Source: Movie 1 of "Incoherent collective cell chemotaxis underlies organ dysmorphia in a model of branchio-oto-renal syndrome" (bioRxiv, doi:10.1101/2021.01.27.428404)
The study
The authors disrupt Eya1, a gene linked to branchio-oto-renal syndrome in humans, in zebrafish embryos and examine the posterior lateral-line primordium. This is a group of about 150 cells that gives rise to the sensory organs called neuromasts.

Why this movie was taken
It appears to be the wild-type reference for comparison with Eya1-deficient embryos. The supplied caption gives no genotype; wild type is inferred from the file order and the matching figure. The line is Tg[gSAG181A;SAGFF(LF)19A;UAS:RFP]. Green is EGFP from gSAG181A, an enhancer trap for the posterior lateral-line primordium. Red is RFP driven by SAGFF(LF)19A, an enhancer trap at the ebf3 locus, described as marking rear primordial cells, pro-neuromasts and interneuromast cells. The embryo is anaesthetised, mounted in agarose and imaged by confocal z-stacks with a 20X objective at 28°C. There is a single panel with a printed clock, 0 to 495 min over 100 frames (about 5 min apart). No scale bar is visible.

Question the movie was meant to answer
How do the position, shape and two marker signals of the primordium behave over time in an unperturbed embryo?

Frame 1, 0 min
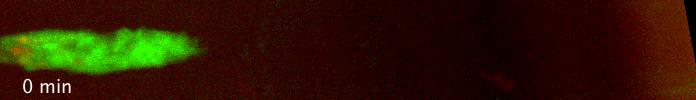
The posterior lateral-line primordium is a cohesive group of about 150 cells that travels under the skin along the trunk toward the tail, building sense organs as it goes. Other work shows that its cells follow a stripe of the chemokine Cxcl12a through the receptor Cxcr4b, while Ackr3b (Cxcr7b) at the rear removes the ligand and so keeps a gradient across the group. Wnt signalling maintains a proliferative leading zone. Behind it, Fgf signalling gathers cells into rosettes, the pro-neuromasts, which are laid down in turn with chains of interneuromast cells between them. This embryo, presumably wild type, should show how migration, deposition and marker expression run together before Eya1 is disturbed.

At the start the primordium is a compact, elongated group with strong EGFP throughout and one tapered end, probably the leading tip, facing tissue with no labelled lateral-line cells. RFP from the ebf3-locus trap is weak and confined to a few cells at the opposite end, which fits its reported rear identity and suggests that few cells have yet accumulated the reporter, since Gal4-driven RFP lags behind promoter activity. The rear reaches the field edge, so earlier deposits cannot be judged, and one frame cannot yet show movement.

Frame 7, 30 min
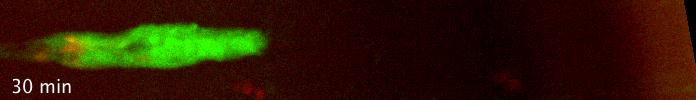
The primordium is migrating as one cohesive group, which confirms that the tapered end leads. Its tip advances at a nearly even pace by rather more than a quarter of the group's length in 30 minutes. RFP-positive cells outside the lateral line barely shift, so this is true migration and not embryo drift. The steadiness fits continuous chemokine guidance, though the ligand is not visible here.

The rear RFP-positive cells are carried forward about three-quarters as far as the tip, so the group already stretches gently but these cells have not been deposited. Adhesion to their neighbours and their own motility probably both contribute. Behind them, the tissue entering view narrows into a faint strand with weak EGFP and some RFP, probably trailing cells that will become interneuromast cells. RFP stays concentrated at the rear, with a weaker patch farther forward beside an EGFP-poor area that travels with the group. That area could be a forming rosette or simply dimmer cells; this resolution cannot tell.

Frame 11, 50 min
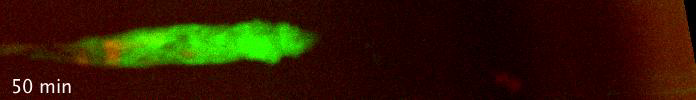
The primordium keeps migrating without dropping a cluster, and its front still slightly outpaces its rear. The tip covers about a fifth of the group's length in 20 minutes, at the same average pace as before, while the main rear RFP-positive cells cover about 85% of that distance, a smaller lag than in the first 30 minutes. The weak RFP patch farther forward nearly keeps up with the tip, so the gentle stretch lies mostly between these two landmarks. Rear cells may have less traction or guidance, but the difference is small and none has stopped.

The leading zone also changes shape: its blunt end becomes pointed and its flanks widen and turn uneven, while the bulge farther back flattens. Leading cells are probably extending protrusions and rearranging; division could contribute, but individual cells are not resolved. Behind the RFP-positive cells, more of the thin, EGFP-weak strand is exposed, consistent with trailing cells being drawn into an interneuromast chain. RFP remains strongest at the rear, but a dim streak now reaches forward from it along one flank, so some cells ahead of the main group are also accumulating the reporter.

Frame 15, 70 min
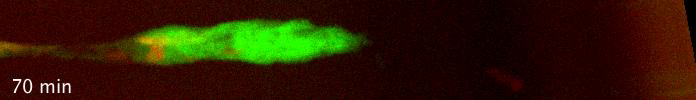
The primordium is beginning to divide along its length into a front mass and a smaller rear cluster, while still migrating as one. A shallow waist forms just ahead of the rear cluster and is clearest by 70 min. This fits a maturing pro-neuromast becoming compact before deposition, probably through Fgf-driven apical constriction, though a rosette centre is not resolved.

Deposition has not begun: the main rear RFP-positive cells travel nearly as far as the tip, so the slowing I suggested earlier has not progressed. A dimmer RFP-positive cell or small group behind them does fall back, and the EGFP-weak strand lengthens, supporting the idea of an interneuromast chain being drawn out under tension. RFP also becomes more visible along one flank of the rear cluster, from reporter accumulation or cell rearrangement.

The tip alternates between blunt and pointed, advancing unevenly while the cells behind move steadily. Leading cells are probably extending and retracting protrusions, so the earlier front reshaping looks transient.

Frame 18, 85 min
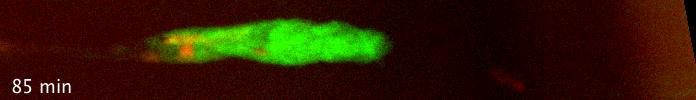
The primordium keeps migrating as one group, and its rear now moves at least as fast as its tip. The main RFP-positive rear cells and the weaker patch farther forward advance together at a steady pace, so the earlier stretching has stopped and the group is slightly shorter. Rear cells therefore remain mechanically coupled to the front and still motile, and deposition has not begun.

The waist has not deepened: it fills in along one flank and persists on the other, so the rear cluster is not yet separating. The leading end fills out from a point to a blunt front, probably because cells behind catch up with a retracting or slower tip.

The small RFP-positive group I described as falling back now advances with the rear. The strand behind it disappears between 70 and 75 min along its whole visible length at once, without drawing back, and part of it faintly returns. A shift out of the imaged depth therefore explains the loss better than recoil of a strand under tension. RFP stays largely confined to the same places.

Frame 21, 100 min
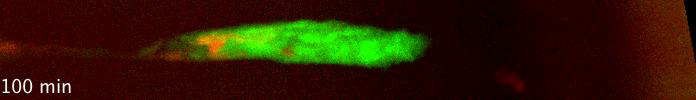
The primordium is still migrating without depositing a cluster, and the front is again pulling ahead of the rear. The tip advances very evenly, by about a sixth of the group's length in 15 minutes, while the main RFP-positive cells and the weaker patch ahead of them cover only about three quarters of that distance. Stretching that reverses and returns suggests elastic coupling, with front and rear taking turns to catch up, rather than a steady approach to deposition.

The remaining waist fills in, leaving a smoother spindle, so my reading of it as a pro-neuromast about to separate now looks wrong. It was probably transient packing, although rosettes could still be present inside. Near the front, one flank bulges behind a narrower tip, consistent with cells rearranging.

Behind the group, a faint EGFP-positive cell or small group elongates and keeps moving forward, apparently still attached. Farther back, more RFP-positive tissue appears along the strand, possibly following interneuromast cells. RFP within the primordium keeps its pattern but has been brightening steadily, to more than twice its summed level at 30 min, while EGFP has risen only slightly. The rear cells are therefore accumulating the ebf3-locus reporter while they are still being carried.

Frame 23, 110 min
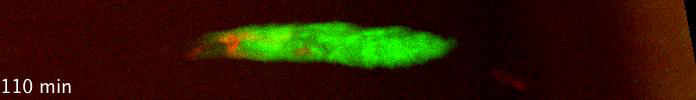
The primordium keeps migrating without depositing a cluster, and its front continues to pull ahead of its rear. The tip advances by about a tenth of the group's length in 10 minutes, while the main RFP-positive cells and the weaker patch ahead of them cover roughly 60% of that distance. Stretching lies mostly ahead of the weaker patch, so leading cells are probably extending or rearranging while the rear two-thirds moves together. The leading end sharpens from blunt to pointed by 105 min and stays so, and a shallow indentation forms on one flank behind the leading mass. Given the earlier transient waist, this is not yet evidence of a cluster separating.

By 110 min the trailing strand, its RFP-positive tissue far behind and the faint EGFP-positive rear cell vanish together. As at 75 min, such simultaneous loss argues for a shift in imaged depth. The change in the main RFP signal to a dimmer ring may share that cause, so it need not mean lower expression.

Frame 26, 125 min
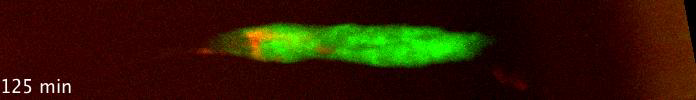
The primordium keeps migrating, and a rear cluster becomes better defined while still being carried along. The tip advances by about an eighth of the group's length in 15 minutes, somewhat more slowly than in the previous interval, and the main RFP-positive cells and the weaker patch ahead cover roughly three-quarters of that distance. These two RFP landmarks keep nearly constant spacing, so stretching again lies in the leading part. There the pointed end broadens and the flank indentation fills in, probably as leading cells extend and rearrange.

A shallow waist reappears on both flanks near the weaker RFP patch, so RFP-positive cells now border a rounded, EGFP-bright cluster at front and rear. This could be a pro-neuromast compacting, but the previous waist was reversible and no rosette centre is resolved.

The rearmost RFP-positive cell falls behind the main group and almost stops by 125 min, with a thin strand visible again behind it, consistent with a trailing interneuromast cell being drawn out. The strand's return and the brighter main RFP signal support an imaging-depth explanation for their earlier dimming.

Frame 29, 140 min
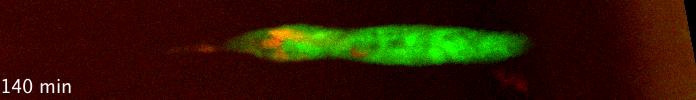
The primordium is now stretching across the waist, so the rear cluster is falling behind the front mass while still moving. The tip speeds up and covers about a seventh of the group's length in 15 minutes. The weaker RFP patch travels most of that distance, but the main RFP-positive cells only about half. The spacing between these two landmarks, nearly constant before, therefore grows. The waist persists and narrows a little, a stronger sign of a compacting pro-neuromast than the earlier transient one, but the cluster has not been deposited.

The rearmost RFP-positive cell stays essentially in place throughout as the group draws away, leaving a thinner, EGFP-weak link. It has probably lost the drive to migrate and is becoming an interneuromast cell. Small EGFP-poor spots appear ahead of the waist. They could be rosette centres, rounded dividing cells or simply dimmer cells. RFP still borders the rear cluster, with little sign of forward spread.

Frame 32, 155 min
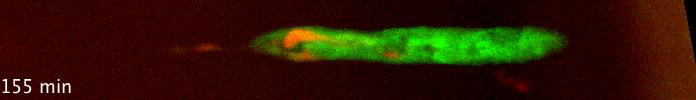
The primordium is now stretching almost entirely through its rear part. The tip advances by about a ninth of the group's length, with a brief slowdown near 150 min, and the weaker RFP patch nearly keeps pace, but the main RFP-positive cells again cover only about half that distance. The lag seen at 140 min has persisted without growing, so these rear cells have probably settled at a lower traction or guidance before deposition, though they have not stopped.

As this region lengthens, its waist becomes shallower and the rear cluster slimmer, so the narrowing I took as compaction was probably at least partly stretching. The main RFP signal becomes a brighter arc around an EGFP-poor spot and extends forward along one flank, consistent with reporter accumulation and cell elongation; a rosette centre there is only a possibility.

Ahead of the waist, an EGFP-poor spot persists and travels with the front, making a stable structure such as a rosette centre more plausible. The rearmost RFP-positive cell remains in place while its link to the group thins almost to invisibility.

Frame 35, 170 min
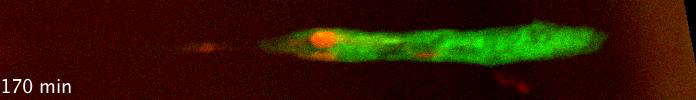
The primordium keeps migrating and is now lengthening most strongly at its rear end, still without depositing a cluster. The tip advances by about an eighth of the group's length at a fairly even pace. The weaker RFP patch covers most of that distance and the main RFP-positive cells rather more than half, while the EGFP-weak trailing edge covers only about a fifth. This graded lag, increasing rearward, suggests that rear cells lose motility or guidance progressively while adhesion still pulls them along. The trailing cells are being drawn into a longer taper, perhaps the next interneuromast cells. The RFP-positive cell left behind earlier stays in place.

The main RFP arc condenses into a compact, rounded body by 165 min, probably one cell or a few rounding up or repacking; mitotic rounding is possible, but no division is seen. The leading zone broadens on both flanks behind a narrower tip, consistent with cell rearrangement. The EGFP-poor spot ahead of the waist is no longer distinct, weakening my suggestion of a stable rosette centre there.

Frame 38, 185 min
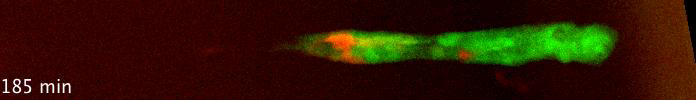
The primordium is now splitting into a front mass and a rear cluster, joined by a narrowing, EGFP-poor neck. The weaker RFP patch, just ahead of the neck, advances steadily by about a ninth of the group's length, while the main RFP-positive cells cover only about half that distance. The neck is therefore probably being stretched as a pro-neuromast lags. The rear cluster still moves, so it has not been deposited, and earlier waists were reversible.

The front mass shortens at the same time. Its tip blunts and almost stalls until 180 min, then resumes, as cells behind catch up and the leading end widens. Leading cells probably retracted protrusions before repacking; group migration itself did not stop.

The rounded RFP-positive body becomes irregular and joins signal on the opposite flank, arguing for reversible rounding or repacking rather than a visible division. The RFP-positive cell left behind dims in place together with RFP-positive tissue outside the lateral line, so a depth shift is likelier than reduced expression.

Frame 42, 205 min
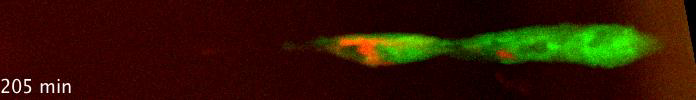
The rear cluster is separating as a discrete unit while still being carried forward. The front mass speeds up after its stall, and its tip advances by about a seventh of the group's length. The weaker RFP patch nearly keeps pace, but the main RFP-positive cells cover only about half that distance. Both ends of the rear cluster move at a similar reduced rate, so it hardly lengthens. The earlier graded stretching has given way to thinning of the EGFP-poor neck and the cells just ahead of it. Internal cohesion now probably exceeds the cluster's coupling to the front, as expected of a pro-neuromast nearing deposition, and this waist looks less likely to reverse than earlier ones.

The leading end changes steadily from blunt to pointed and its uneven flank smooths, probably as leading cells extend again. An EGFP-poor spot ahead of the weaker RFP patch travels with the front by 200–205 min, possibly a rosette centre. RFP extends forward along one flank of the rear cluster, while a faint EGFP-positive cell stays behind its taper, probably a future interneuromast cell.

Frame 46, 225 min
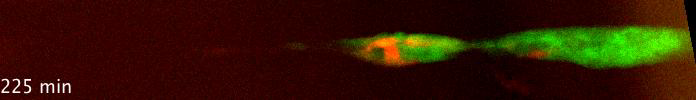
The rear cluster is now a discrete unit, linked to the front mass only by a thin, EGFP-poor bridge, but it is still being carried and has not been deposited. Its front, rear and main RFP-positive cells advance together at about 70% of the pace of the weaker RFP patch ahead of the bridge. The cluster therefore keeps its length while the bridge thins and lengthens, probably as future interneuromast cells are stretched. It has not slowed further: its relative pace is slightly higher than in the last interval, so some motility or pull persists.

The front mass first extends a narrow tip, then fills it with EGFP-bright cells from 215 min, probably as followers advance. The tip reaches the edge of the imaged area, so its later speed cannot be judged. The EGFP-poor spot I suggested as a rosette centre has faded, weakening that reading.

In the rear cluster, the RFP-positive cells rearrange around an EGFP-poor spot. The faint EGFP-positive cell behind barely advances, and its gap from the cluster widens, supporting an interneuromast fate.

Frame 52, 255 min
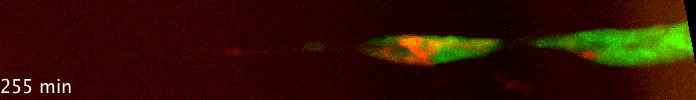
The rear cluster has nearly detached from the front mass but is still being carried, so deposition is not complete. The front mass accelerates after 240 min, judging by its weaker RFP patch. The cluster's leading end covers about three-fifths of that patch's distance, its main RFP-positive cells about half, and its trailing end slightly less. The cluster therefore lengthens modestly and tapers forward, ending the constant length I described at 225 min, while the bridge stretches until its EGFP almost disappears. Residual adhesion probably still pulls the cluster's front as motility fails behind. Its RFP-positive band tilts from transverse to oblique, consistent with this shear.

The two trailing cells also creep forward, at about the pace of the cluster's rear, while RFP-positive tissue outside the lateral line stays still. They are therefore not fully parked, as I had suggested, and probably remain tethered or weakly motile.

Near the leading end of the front mass, an EGFP-bright arc partly encloses a dimmer area around 240–245 min and moves on tailward to the edge of the imaged area. It travels with the migrating cells, so a rosette centre or a rounding cell is possible, but neither is resolved and no division is visible.

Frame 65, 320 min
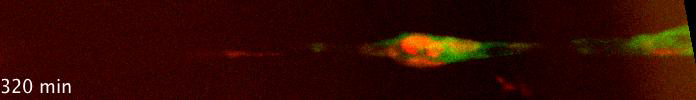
The rear cluster has been deposited as a pro-neuromast. Its main RFP-positive cells creep forward until about 265 min, shift slightly back by 295 min and return by 320 min, so they gain almost no net distance while the weaker RFP patch in the front mass travels on by well over half the cluster's length. The cluster has probably lost directed migration, and its cohesion now exceeds any remaining pull.

Once parked, its front draws back while its rear edge hardly moves, so its body becomes shorter and rounder behind a thin, EGFP-weak extension pointing toward the departing front. RFP-positive tissue outside the lateral line stays still meanwhile, so this is not embryo drift; lost pull through the thinned bridge or contraction within the cluster could explain it. After 300 min the cluster's rear edge moves up by about a tenth of its length. RFP-positive cells repack from an oblique band through an arc into a rounded group with signal along one flank. This fits rosette compaction, but no centre is resolved.

The two trailing cells stop too, suggesting that their earlier creep was mostly towing; the RFP-positive one elongates, as expected of an interneuromast cell. The front mass also slows, to roughly a third of its pace from about 265 to 295 min, while cells round up on one flank of its rear, then speeds up again. From about 300 min, faint EGFP-positive cells drop behind it, probably starting the next chain. The flank bulge is gone by 310 min; mitotic rounding is possible, but no division is resolved.

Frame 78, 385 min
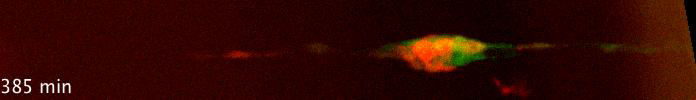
The primordium's front mass migrates out of the imaged area by about 350–365 min, leaving the deposited pro-neuromast with interneuromast cells strung out on both sides. Ahead of it, two thin cells or small groups, the nearer with both markers and the farther mainly EGFP-positive, creep after the front mass until about 350 min, then stay nearly in place. This supports the next chain I suggested, with cells probably towed until their links thin or their own motility fails.

The pro-neuromast stays parked and its front edge barely moves, so departure of the front mass no longer pulls it along. Its RFP-positive cells repack from two flanking groups around a dim spot into a more continuous mass filling the rear and middle; the spot lasts until about 365 min, then closes. Rosette compaction is plausible, but a transient gap is poor evidence for a stable centre. RFP accumulation may also contribute. Cells at the front remain mostly EGFP-positive, so the marker asymmetry survives deposition. The older trailing cells stay put.

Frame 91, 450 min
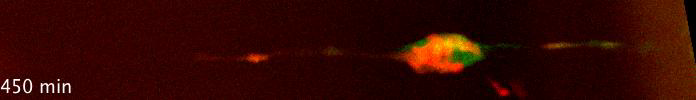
The deposited pro-neuromast stays parked and continues to round up. Its front extension persists until about 430 min, then largely withdraws, leaving a fine strand, while the rear taper shortens and the body becomes slightly deeper. Cell cohesion, probably with apical constriction, is likely drawing edge cells in. RFP-positive cells extend forward along one flank by 430 min, so both flanks now border the EGFP-only group near the front. Cell repacking or rising RFP in cells already there could explain this. An EGFP-only patch also persists on a rear flank, so the marker asymmetry is not strictly front to rear.

The older trailing cells are not as fixed as I said. The RFP-positive cell body advances until about 405 min, then stops, while its rear process stays put, suggesting movement along an already stretched cell. The EGFP-positive cell drifts forward later. Ahead of the pro-neuromast, the nearer cell moves tailward and narrows its gap to the farther one. The farther cell shifts back only about as much as RFP-positive tissue outside the lateral line, so it is probably holding its place on a slightly drifting embryo. The nearer cell is moving on its own, long after the front mass has left, which favours local motility or tension from its neighbour over towing by the primordium.

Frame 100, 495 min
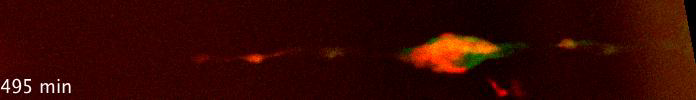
The deposited pro-neuromast is reshaping again, stretching tailward at its front while its rear edge stays almost fixed. From about 460 min, EGFP-only cells rebuild a tapered front extension, and RFP-positive cells along one flank follow until the blunt front is pointed. The main body shifts forward only slightly and keeps its depth, so this is mostly local protrusion and repacking, not resumed migration. The rounding and withdrawal I described at 450 min were therefore reversible. Front cells are probably still motile, or pulled by the interneuromast strand, although no taut link is visible. The EGFP-only group elongates but remains distinct, so marker asymmetry persists to the end.

Ahead, the nearer interneuromast cell moves tailward and rounds after about 480 min, further narrowing its gap to the farther cell. Behind, the RFP-positive cell body stays put while its forward process becomes clearer. The EGFP-positive cell drifts forward, then back, suggesting local motility without steady migration.

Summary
The posterior lateral-line primordium migrates as one cohesive group and leaves sense-organ precursors behind. Other work attributes its guidance to Cxcl12a, with Cxcr4b strongest in leading cells and Cxcr7 in trailing cells (PMC1847803), and its rosettes to Fgf signalling; none of these is visible here. Until about 125 min the rear RFP-positive cells mostly cover two-thirds to nine-tenths of the tip's distance, with one full catch-up at 70–85 min. From 125 min they cover only about half of it until the tip stalls briefly at 170–180 min, and even then they lag the cells just ahead of them. Waists form and relax until, around 185–205 min, an EGFP-poor neck persists and the rear cluster begins to separate. By 225–255 min only a thin bridge joins it to the front mass, and by about 265 min it has essentially parked as a pro-neuromast, shifting slightly back and then forward again by 320 min. The front mass slows from about 265 to 295 min, speeds up again and leaves the imaged area by 350–365 min, with presumed interneuromast cells dropping behind it from about 300 min. The pro-neuromast becomes richer in RFP relative to EGFP, rounds up, and by 495 min has tapered forward again. Reduced traction or guidance at the rear, with cohesion inside the cluster, probably drives the separation.

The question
The movie answers the question partly. Position is clear for one embryo: the group advances steadily (0, 100 and 155 min), then its rear slows and parks while the front mass continues (255 and 495 min). Shape is also clear at group scale, from a spindle to a stretched group to two bodies joined by a bridge, although rosettes are not resolved. The markers are partly answered: EGFP dominates the migrating group, while RFP starts in a few rear cells, more than doubles in total between 30 and 105 min, and fills most of the deposited cluster by 495 min. From 230 to 495 min the cluster's summed RFP rises about 1.8-fold while its EGFP falls by roughly 40%. Opposite changes in one body point to real reporter accumulation rather than repacking or a depth shift alone, although EGFP bleaching may contribute and RFP-positive tissue outside the lateral line also brightens. Abrupt depth-like losses of faint trailing cells at 75, 110 and 180 min limit what can be said about them. Genotype is inferred, only one deposition is followed, and without a mutant the movie says nothing about Eya1.

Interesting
The weaker RFP patch stays with the front mass when the group splits: it lies a short way ahead of the neck at 185–205 min and in the rear part of the front mass at 255 min. It may mark cells of the next deposit, switching on ebf3-locus activity well before they separate. I am fairly sure of the position, but not of fate or any causal role. Tracking single cells with a short-lived reporter, then ablating the patch, would test this.

The rear slows gradually and keeps being carried, so deposition may be a contest between declining motility and adhesion. Once the bridge has thinned, the cluster's front draws back while its rear barely moves, which could be release of pull or active rounding. The slowing and the retreat are clear; the mechanics are a guess. Laser-cutting the neck at 185–225 min and measuring recoil and later cluster movement would test it.

The parked pro-neuromast keeps a distinct EGFP-positive, RFP-poor group near its front, and that region withdraws and extends again, while a nearby presumed interneuromast cell moves tailward long after the primordium has gone. This group could have a separate fate or stay motile. I am fairly sure of the asymmetry, but not of fate. Photoconversion with a membrane marker, followed to hair-cell differentiation, would test it.

